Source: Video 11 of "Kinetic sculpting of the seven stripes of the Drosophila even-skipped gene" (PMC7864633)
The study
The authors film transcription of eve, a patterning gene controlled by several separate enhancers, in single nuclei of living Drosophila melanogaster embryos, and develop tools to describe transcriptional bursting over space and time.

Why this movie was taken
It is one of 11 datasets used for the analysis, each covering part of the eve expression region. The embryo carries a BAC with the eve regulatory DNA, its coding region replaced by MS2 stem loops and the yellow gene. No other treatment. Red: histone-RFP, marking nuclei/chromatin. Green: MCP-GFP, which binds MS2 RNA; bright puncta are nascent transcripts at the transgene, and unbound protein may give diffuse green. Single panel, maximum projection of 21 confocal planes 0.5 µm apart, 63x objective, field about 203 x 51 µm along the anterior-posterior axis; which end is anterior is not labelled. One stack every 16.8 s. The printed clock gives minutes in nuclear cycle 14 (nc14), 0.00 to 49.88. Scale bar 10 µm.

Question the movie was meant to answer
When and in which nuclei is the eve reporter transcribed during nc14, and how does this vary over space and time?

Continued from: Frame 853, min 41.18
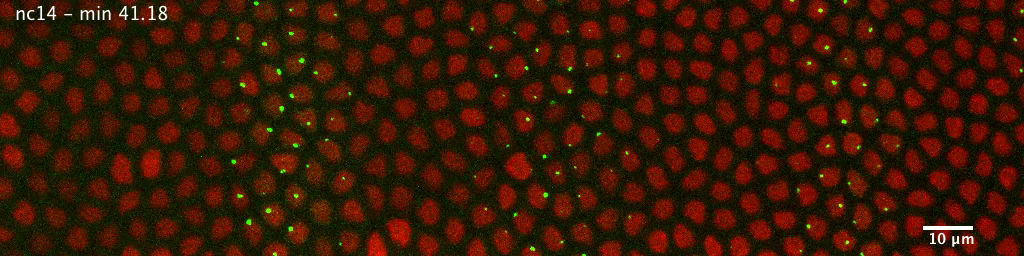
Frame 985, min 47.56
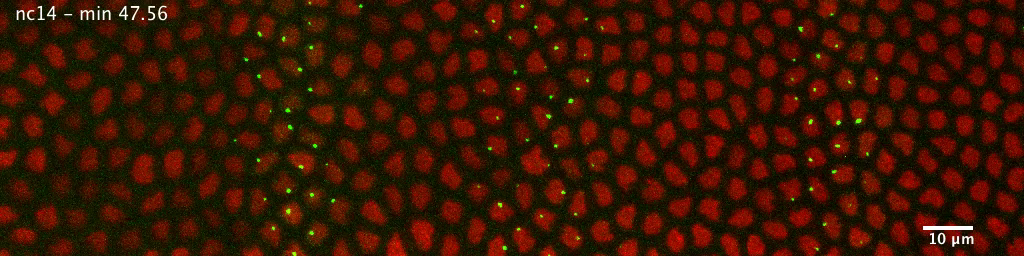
The embryo is moving its zones of eve reporter activity across its nuclei. Nuclei of the middle band drift about 4 µm toward the scale-bar end, yet the band's centre moves about 3 µm the other way: roughly a dozen nuclei on its scale-bar side lose their MCP-GFP spots, while the early-exiting side keeps those recruited earlier and gains a few. Promoters are therefore shutting down on one flank and firing on the other. This strengthens the border-shift idea from 40.89.

The other two bands change in the same sense. In the early-exiting-end band, nuclei move 4–5 µm but the band's centre less than 2 µm, because spots vanish mainly along its mid-field side. The scale-bar-end band loses its outermost spots and gains several on its mid-field side. A common shift toward the early-exiting end fits moving gap-factor boundaries better than independent pauses would, although no gap factor is visible here.

The early-exiting end drifts steadily and farther than the scale-bar end, so the sheet shortens along the axis by about 2% and widens slightly across it, perhaps through tissue movement before gastrulation. Nuclei at the early-exiting end remain angular or lobed, and still show no sustained spots.

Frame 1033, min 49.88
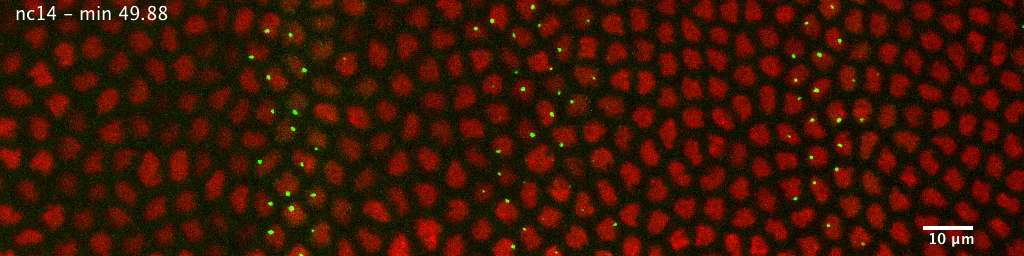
The embryo keeps its three bands of eve reporter activity as the movie ends, but promoters are still dropping out along one flank of each. The early-exiting-end band loses MCP-GFP spots mainly on its mid-field side, including one present through about 48.7, while its core loci stay bright. The middle band loses about six on its scale-bar side, and the scale-bar-end band about five on its outer side, where one of the bright core loci also dims while its neighbour holds. Reduced loading along matching flanks, probably from repression, fits this narrowing; pauses between bursts could contribute.

Almost no new nuclei are recruited on the early-exiting flanks, and one middle-band spot even appears by 49.30 on the scale-bar side and holds. The border shift seen at 47.56 therefore continues only as retreat of one edge, while the surviving spots travel about 1 µm with their nuclei.

Early-exiting-end nuclei drift about 1 µm toward mid-field and scale-bar-end nuclei less, so mild compression persists. Some of the former become more bent or pinched, probably as the cytoskeleton presses on pliable envelopes. They remain without sustained spots even as their histone-RFP brightens, which supports genuine silence there.

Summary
The syncytial embryo turns broad eve activation into three bands of bursting promoters. Nuclei finish mitosis without MCP-GFP spots; a first faint locus appears at 2.61–2.90 and is clear by 3.48. About 20 nuclei are active at 5.22, 70 at 6.38 and 140–150 at 8.70–10, forming a broad zone. From about 10 to 14 min many loci go silent, and at 16.53–16.82 three coarse groups remain, with about 105 active nuclei. These become denser, narrower bands by 25–32 min and, after about 40 min, lose spots mainly on one flank; they are distinct at 49.88, while the early-exiting end stays almost silent.

Within bands, neighbouring loci, and even two loci in one fused nucleus, switch out of step over minutes, as expected if promoters stochastically start and stop loading polymerases. In other work, separate enhancers read activators and gap repressors to set where loading is allowed; the bands probably reflect this, though no enhancer or repressor is visible here. Meanwhile nuclei swell and round up, the sheet contracts and then spreads, mostly across the axis, and nuclei become angular from about 40 min, probably through cellularization.

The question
The movie answers the question clearly at the level of pattern for this region, and partly for single nuclei. Detectable transcription starts at about 3–5 min in scattered nuclei, spreads broadly, then resolves into three bands (16.82, 32.19) that persist to 49.88. The authors' own animation of this embryo assigns them to eve stripes 1, 2 and 3, which makes the early-exiting end anterior. Their spacing, about 55 µm or nine nuclei, fits, and two or more nuclei at the scale-bar edge of the field, active from about 34 min and some 36 µm beyond the third band, are probably the margin of stripe 4. Activity varies in space through band membership and in time through minute-scale pulses, clearest at 16.82–20.59 and 27.84–32.19. Burst rates, durations and initiation need traced, calibrated spots and modelling. Weak loci, field-wide steps in chromatin brightness and polymerase run-off limit direct reading, and one movie cannot show embryo-to-embryo variation.

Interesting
1. Two genomes, one nucleus: a two-lobed mid-field nucleus becomes one large nucleus by 16.82 and carries a reporter spot at each side, out of step at 16.82–20.59 and both bright at 25.52. Failed division probably left two transgene copies in shared nucleoplasm (moderate to high confidence). This is a natural test of whether promoters switch independently under identical factor levels; more such nuclei, with DNA content measured, would settle it. The oversized pairs may be inherited polyploids.

2. Stripes move across nuclei: from about 38 min the middle band recruits nuclei on its anterior side, and by 47.56 all three bands have lost spots on their posterior sides while nuclei drift posteriorly. The middle band shifts about 7 µm, roughly one nucleus, relative to its nuclei (moderate confidence; recruitment stops near the end). Anterior shifts of gap domains and pair-rule stripes are known in nc14 [PMC5633203]; drift-corrected tracking in several embryos, with labelled gap proteins, would test the cause.

3. Nuclear memory of output: by 41.18, band nuclei hold more diffuse MCP-GFP than silent ones, in proportion to their recent spot signal. Retained loop-bearing RNA is likely (moderate confidence; spot blur contributes). Blocking transcription and timing the loss of haze would test it.

4. Sheet relaxation: nuclei crowded at the scale-bar end at 5.22 (spacing 4.9 µm) are more evenly spaced by 16.82 (about 5.7 µm), after inward flow and then crosswise spreading of some 13–26%. Cortical flow may even out density after the mitotic wave (moderate confidence; drift and curvature contribute). Wider-field tracking, with actomyosin inhibited, would test it.

